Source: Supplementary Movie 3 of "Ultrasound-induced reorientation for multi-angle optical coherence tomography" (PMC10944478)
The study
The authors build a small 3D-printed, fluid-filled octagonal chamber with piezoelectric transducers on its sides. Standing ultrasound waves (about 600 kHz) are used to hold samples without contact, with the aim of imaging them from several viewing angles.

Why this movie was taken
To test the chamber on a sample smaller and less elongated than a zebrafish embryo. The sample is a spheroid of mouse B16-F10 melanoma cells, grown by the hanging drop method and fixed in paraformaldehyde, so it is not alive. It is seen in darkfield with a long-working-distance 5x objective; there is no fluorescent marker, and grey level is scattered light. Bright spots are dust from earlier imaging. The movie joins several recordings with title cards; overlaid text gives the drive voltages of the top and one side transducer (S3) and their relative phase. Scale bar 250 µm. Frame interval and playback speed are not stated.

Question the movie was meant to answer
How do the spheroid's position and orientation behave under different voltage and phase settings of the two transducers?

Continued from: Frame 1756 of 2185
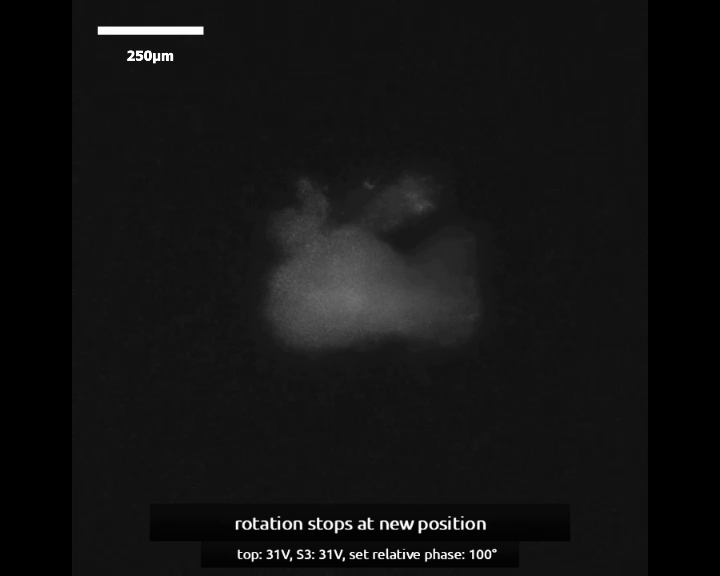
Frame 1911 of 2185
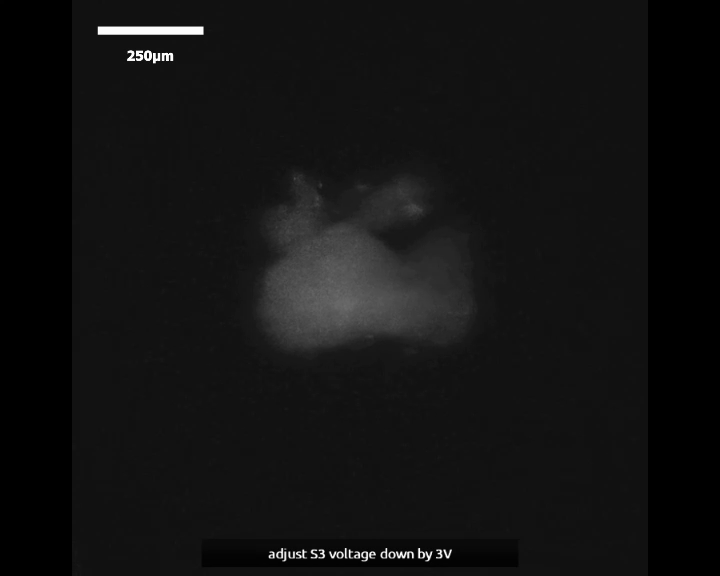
The S3 drive has been cut by 3 V, presumably from 31 V to about 28 V, and the fixed melanoma aggregate has begun to leave its locked pose. It stays still through most of the interval, and for about 30 frames after the caption announces the change. Then both lobes shift together by about 15 µm along the long axis, toward the larger lobe, as if the trap centre had moved again.

Small differences suggest the start of turning too: the two loose clumps on the ragged flank shift unequally, and faint specks appear at the opposite edge of the waist. The direction cannot yet be read.

In simple crossed-wave models, locking torque grows with the strength imbalance between the waves, while viscous torque scales with their product. If S3 was locally stronger, this roughly 10% cut could weaken locking more than drive and release the body. That would fit my balance idea, but only continued rotation would support it. The long stillness is a recorded hold, since the image grain keeps changing; the caption's timing need not match the switch, so the delay itself is not a reliable measure.

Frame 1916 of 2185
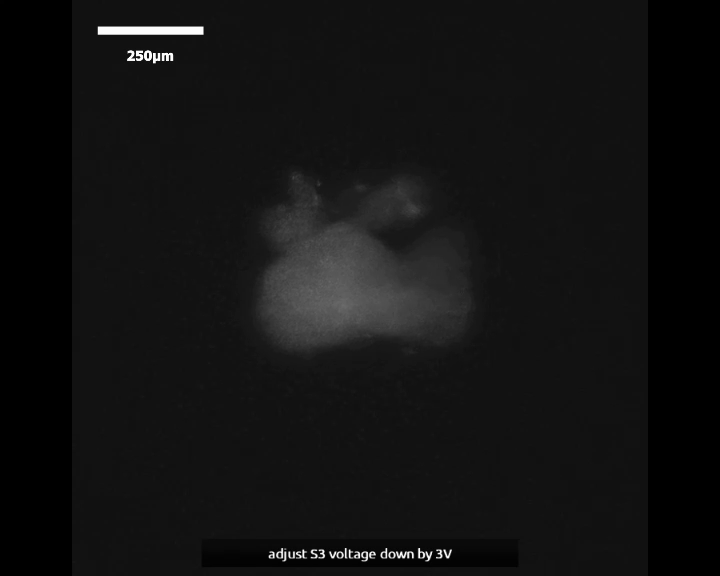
The sound field is still easing the fixed melanoma aggregate toward a slightly shifted trap centre, and it has not clearly begun to turn. Both lobes, the two loose clumps and their dust move together by only about 3–5 µm along the long axis toward the larger lobe, the same direction as the earlier 15 µm shift. The cleft keeps its shape, so this looks like a rigid glide: the S3 cut has probably changed the force balance, and fluid drag slows the body's approach to the new minimum.

Evidence for release from the locked angle has not grown. The clumps now shift almost equally, and the specks at the waist's far edge, which I took as a hint of turning, fade instead of advancing. They may be slipping behind the edge, or changing focus or image sharpness may have dimmed them. The idea that weaker S3 drive frees the rotation therefore remains untested; the flank leaving profile would support it.

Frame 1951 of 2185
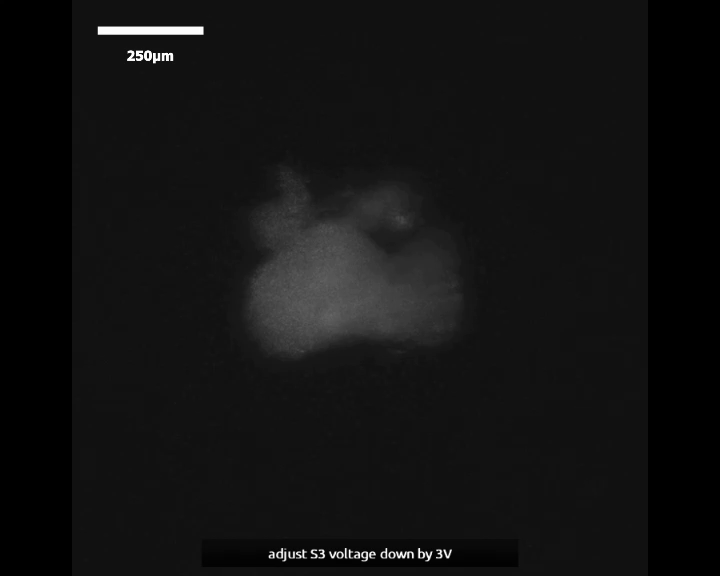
The sound field has begun to tip the fixed melanoma aggregate out of its locked pose while still carrying it toward a new trap centre. The body moves another 20–30 µm along its long axis toward the larger lobe, so the glide was not nearly finished, as my last note implied.

Turning now shows in how the landmarks part company. The dusty clump beside the cleft sinks steadily toward the body by about 25 µm, while the other clump edges slightly outward. An in-plane tilt fits poorly, since the larger lobe's lower edge also moves down. Slow rotation about the long axis, perhaps with some pitch, fits better: one clump leaves profile as the other approaches it.

The direction can be read by comparison. In the counter-clockwise turn this clump rose away from the body at the same pose, so its sinking runs that sequence backward and probably continues the clockwise turn. This modestly supports weaker S3 drive loosening the angular lock, but the body could equally be easing to a new preferred angle.

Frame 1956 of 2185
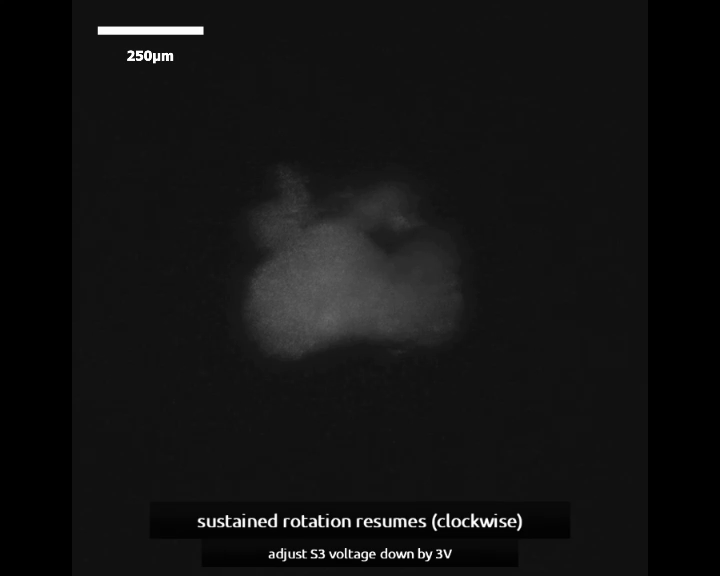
The sound field is now easing the fixed melanoma aggregate round more than it is carrying it along. The far end of the dimmer lobe stays put and the larger lobe's end edges outward by only a few micrometres, so the long-axis glide has nearly stopped. The dusty clump beside the cleft sinks roughly another 5 µm toward the body, continuing its earlier movement, and its bright dust dims.

The caption now announces sustained clockwise rotation, which implies that the S3 cut freed the angular lock, and the sinking clump agrees with that direction. This short interval shows only slow creep, and does not yet distinguish release from settling at a new angle. If steady torque now only just exceeds locking torque, the body should crawl past its old preferred angle and then speed up. The dimming could mean the dust is moving behind the clump or out of focus; since a faint speck on the larger lobe's lower edge also fades, it adds nothing about the motion.

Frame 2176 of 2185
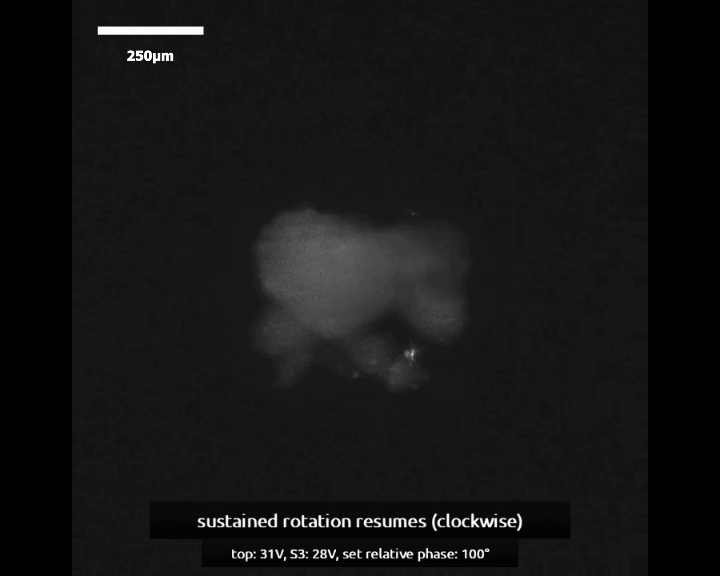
The weaker S3 drive has freed the fixed melanoma aggregate: it leaves its locked pose and makes about half a turn, ending as a near mirror image with both loose clumps along the lower edge. It creeps at first, then swings faster once the flank leaves profile, as expected if steady torque only just exceeds locking torque near the old angle. In the fast part it turns at about the earlier counter-clockwise rate.

The turn is clockwise, continuing the reversal. A bright speck on the larger lobe near the waist, the tracked dust, descends the near face, sharpens at the lower edge and disappears, while the flank emerges there afterwards. Dust therefore leads flank, opposite to the earlier order, and the poses run through the counter-clockwise sequence backward.

At 31 V and 28 V with 100° phase, the lobes stay intact and the trap shifts the body only about 25 µm. With the half turn before the stop, the body has now gone about once round clockwise. The final image is frozen, so continued spinning past this mirror pose remains unseen.

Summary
The system is a paraformaldehyde-fixed mouse melanoma aggregate: a bright larger lobe, a dimmer smaller lobe and a ragged flank of loose cell clumps. Crosslinked cells cannot move themselves, so outside forces set its position and angle. Radiation force probably traps it, while a locking torque on its uneven shape competes with a steady, phase-dependent torque and fluid drag. Times are frame numbers; one turn takes about 312 frames, which matches the authors' reported 12.5 s if playback is 25 frames a second.

The field held four different poses (frames 91–256). At 31 V and 32 V with −82°, the aggregate turned about its long axis for more than two revolutions (346–1081), and turned similarly at 31 V on both drives and −80° (1181–1391). The half turn with the flank behind was slower than the other. A 180° phase change moved it by tens of micrometres (1406–1446) and reversed the turning; it made about half a turn and stopped at 31 V on both drives and 100° (by 1721). Cutting S3 to 28 V moved it again (1911), and it crept, sped up and completed another half turn clockwise (1951–2176). Both lobes and the clumps stayed attached throughout.

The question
The movie largely answers this. Position is robust: the aggregate stays trapped under every setting, with small shifts after the phase change (1406–1446) and the S3 cut (1911–1951). Orientation depends on the settings: it can be held (91–256), spun continuously (621–1081), reversed (1441–1721), stopped (1721) or released by a 3 V change (2176). The reversal is clear, because after the phase change the aggregate runs through its earlier poses in the opposite order and the waist dust comes down the near face instead of up. Sustained clockwise spinning is captioned, but the clockwise motion adds up to about one turn with a stop in the middle. Each transition was tested once and voltage and phase were not swept, so the torque explanation remains an inference. The once-per-turn unevenness suggests that a heavier side or an off-centre seat also matters.

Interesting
1. The aggregate has two lobes joined at a waist (621, 1756). Two aggregates may have fused incompletely, or one may have compacted unevenly. I am confident of the shape but not its origin. Time-lapse imaging of live hanging drops, with differently labelled starting populations, would test this.

2. The smaller lobe stays dimmer as the body turns, though part of its lower edge brightens (1406, 2176). It could hold more melanin, or differ in packing or cell death. My confidence is low to moderate: the aggregate never flips end to end, so uneven lighting or focus could contribute. Flipping it, then sectioning for melanin, nuclei and cleaved caspase-3, would separate these.

3. Loose clumps with gaps project from one flank (1756, 2176) yet never detach. They may be weakly cohesive or late-joining cells, or handling damage before fixation. I am sure of the projections but unsure of their cause; crosslinking may explain their hold. Cadherin and matrix staining, and comparing live with fixed aggregates under the same ultrasound, would help.

